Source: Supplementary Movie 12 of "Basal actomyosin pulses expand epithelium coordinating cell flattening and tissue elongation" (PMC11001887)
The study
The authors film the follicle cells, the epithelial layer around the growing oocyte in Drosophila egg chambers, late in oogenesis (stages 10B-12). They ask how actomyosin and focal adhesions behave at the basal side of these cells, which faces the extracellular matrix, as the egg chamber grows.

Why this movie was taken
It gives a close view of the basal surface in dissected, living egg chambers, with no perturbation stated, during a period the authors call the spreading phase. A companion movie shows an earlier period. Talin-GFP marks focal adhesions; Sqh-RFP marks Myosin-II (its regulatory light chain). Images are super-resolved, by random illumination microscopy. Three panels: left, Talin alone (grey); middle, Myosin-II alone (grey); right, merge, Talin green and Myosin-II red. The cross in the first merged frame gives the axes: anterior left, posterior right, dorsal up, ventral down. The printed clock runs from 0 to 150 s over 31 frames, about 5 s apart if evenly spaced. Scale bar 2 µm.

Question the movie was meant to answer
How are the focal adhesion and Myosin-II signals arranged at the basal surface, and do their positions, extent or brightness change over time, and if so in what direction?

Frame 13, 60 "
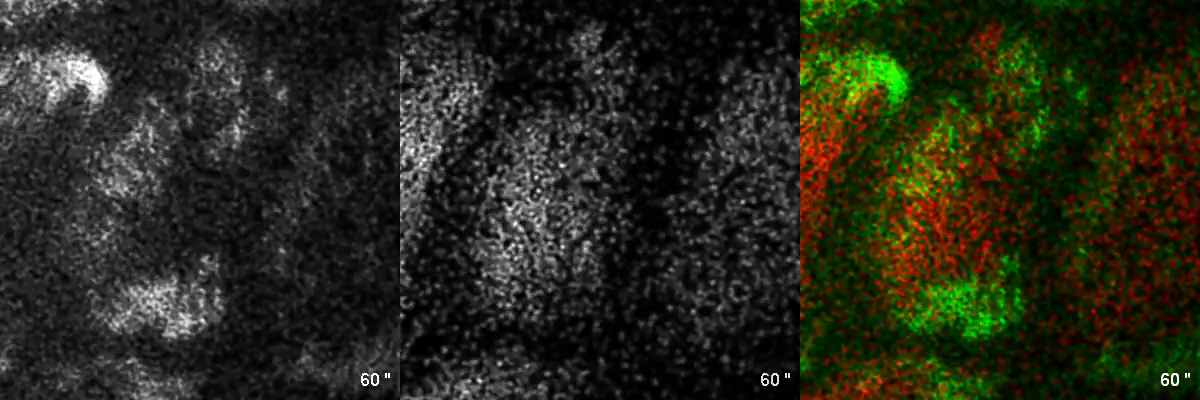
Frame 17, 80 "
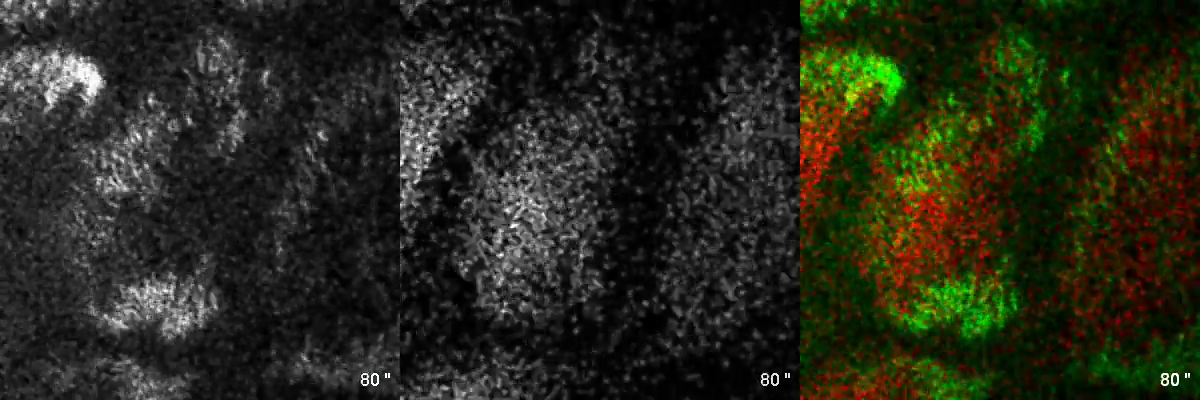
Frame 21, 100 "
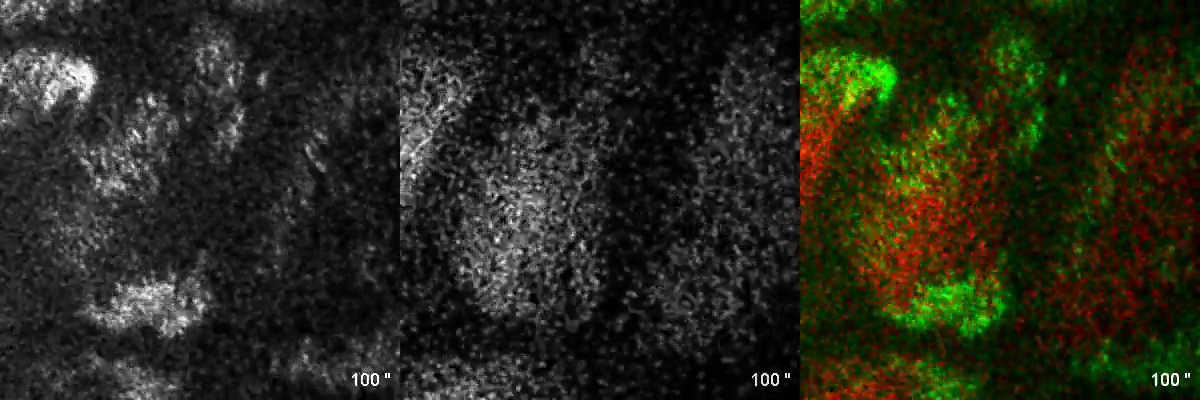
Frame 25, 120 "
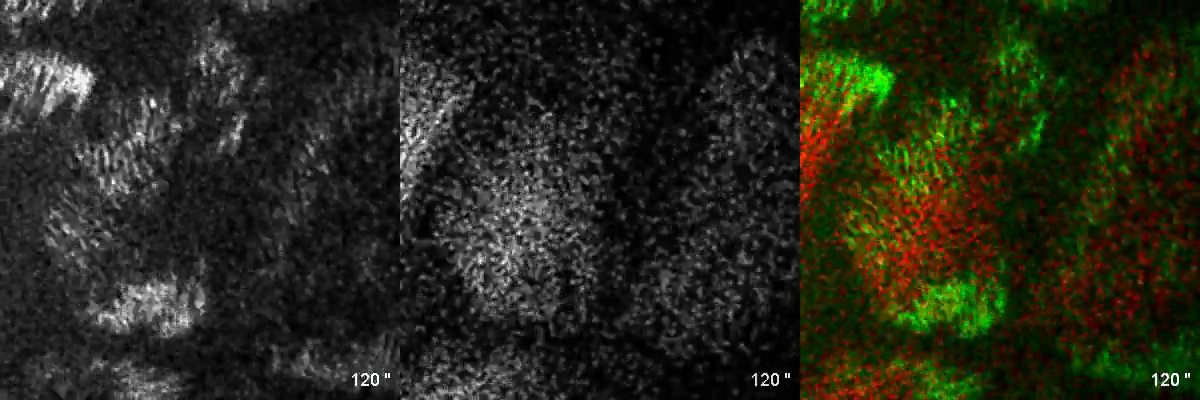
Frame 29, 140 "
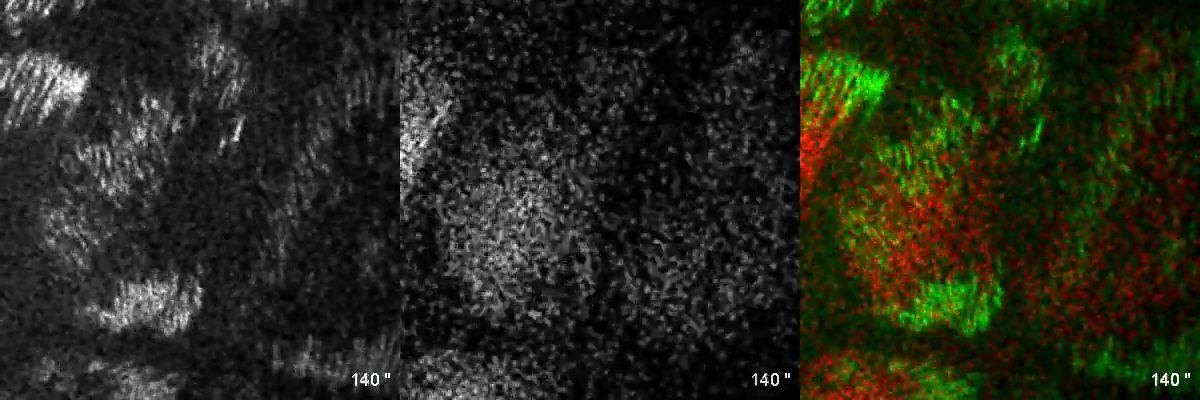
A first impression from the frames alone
The adhesive footprint treadmills anteriorly, with patches moving by end gain and end loss around fixed streaks. Frames: the ventral patch gains Talin at its anterior end and loses it at its posterior end. The lower anterior patch fades and another stands further forward. The Myosin-II field moves the same way by about 1.5-1.8 µm (my earlier measurement), while streaks in the middle of surviving patches hardly move. Inference: the cell builds grip in front and dismantles it behind, so its basal domain translocates on the matrix instead of only stretching. Net displacement is unexpected in a spreading phase if cells simply enlarge as the oocyte grows.

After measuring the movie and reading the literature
Egg chamber cells crawl over fixed grip points
In one late fly egg chamber the follicle cells creep towards the anterior, gaining grip points in front and losing them behind while those in between mostly stay put, which the authors themselves already report.

Late in oogenesis the follicle cells flatten and spread over the growing oocyte. The reader saw one cell's Talin patches gain in front and lose behind around streaks that hardly move, and inferred that the cell walks on its matrix.

What was not tested comes first. The movie has no matrix marker, no z-stack and no photoconversion, so attachment to Collagen IV, focal tilt and new assembly cannot be settled in this field. It is one field with about three cells.

The main observation holds. From frames 11-14 to 28-31 both ends of the ventral patch advance about 1 µm, and the Myosin-II front about 1.25 µm, less than the reader's figure. Loss at the rear is seen in 6 of 6 ventral strips and gain in front in 3 of 6; the lower anterior patch gives 4 of 6 and 6 of 6. The upper anterior patch disagrees in part: it gains in front in 4 of 6 but loses its rear in only 1 of 6. Gaps between cells move anteriorly in 5 of 5 slices, so neighbours move too.

Interior streaks that can be followed do not go along: 19 tracks, median +0.08 µm/min. A registration that recovers most of an injected drift finds none in the anterior direction. Against this, forced tracking kept only 75 of 172 peaks within 0.3 µm, with more ending posterior than anterior. That argues against anterior carriage, but it limits 'fixed' to followable streaks.

Movie 10 repeats the pattern for actin in two cells, and Movie 2 shows the sheet moving about 14 µm only in its spreading panel. In pre-wave Movie 11, 181 of 194 peaks stay within 0.3 µm.

I first thought the rearmost streak was dragged forward. A simulation with fixed streaks under a sweeping edge produces the same apparent shift, so for Talin this is withdrawn; for actin in Movie 10 it remains suggestive.

The source paper already reports the finding: anterior velocity in Fig. 1j, anterior adhesion formation and posterior disassembly in Fig. 2q and Supp. Fig. 9c, movement over static Collagen IV in Supp. Fig. 4n, and the same mechanism in the Discussion. Sherrard and colleagues described fixed front adhesions and a sliding rear adhesion in these cells at stage 7. The reading is right, expected for this phase, and not new.

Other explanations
1. Sample drift: would carry streaks with edges; injected drift is recovered and native anterior drift is absent. About 2%.

2. Focal-plane tilt or rolling section: could trim patch ends but would not readily move both edges of each cell and the gaps the same way past fixed streaks. Not tested by z-stack; blur in frames 9-24 shows focus or reconstruction varied. About 4%.

3. Bodily anterior flow of the adhesions: against it, the 19 interior tracks and the drift control. For it, 21 of 172 forced tracks go anterior, but 45 go posterior. About 2%.

4. Enlargement only: rear edges and gaps also advance; the upper anterior patch alone would fit. About 1%.

5. Codec or fixed-pattern noise holding streaks still: injected drift was added after decoding, so that control does not exclude it; against it, spatial patterns differ between cells and moving edges are visible in the same frames. About 1%.

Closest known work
PMC11001887 (source, opened): same movie, cells, stage and conclusion. Left over: only the laboratory-frame streak tracks.

PMC8610420 (Sherrard et al. 2021, passages opened): nearest independent paper. Same cell type at stage 7, during rotation: front-forming adhesions stay fixed to the substrate and disassemble as the rear nears; a rear adhesion slides with the trailing edge. Differs in stage and in fibres lying parallel, not perpendicular, to travel.

PMC6050267 (keratocytes, passages opened): fibres almost perpendicular to travel, but they rotate like a wheel.

PMC10112906 (centripetal follicle cell migration, abstract opening only): other cells and movement.

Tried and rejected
- Sliding and merging of the rear Talin streak, stated as seen in my first draft: withdrawn, because fixed streaks under a moving edge mimic it.
- The idea that the authors' PIV arrows merely follow the envelope: withdrawn. My own coarse correlation gave only -0.32 to +0.13 µm/min and did not reproduce their arrows, so I cannot say what they track.
- 'Merged with next' counts: unreliable for the same reason.
- Large-window registration: inconsistent, many shifts at the search limit.
- Automatic edges in Movie 11: failed on sparse spots, replaced by peak tracking.
- Upper dorsal-posterior and bottom-left patches: rear peaks anterior in 7 of 9 and 1 of 3 strips, same tracker caveat.

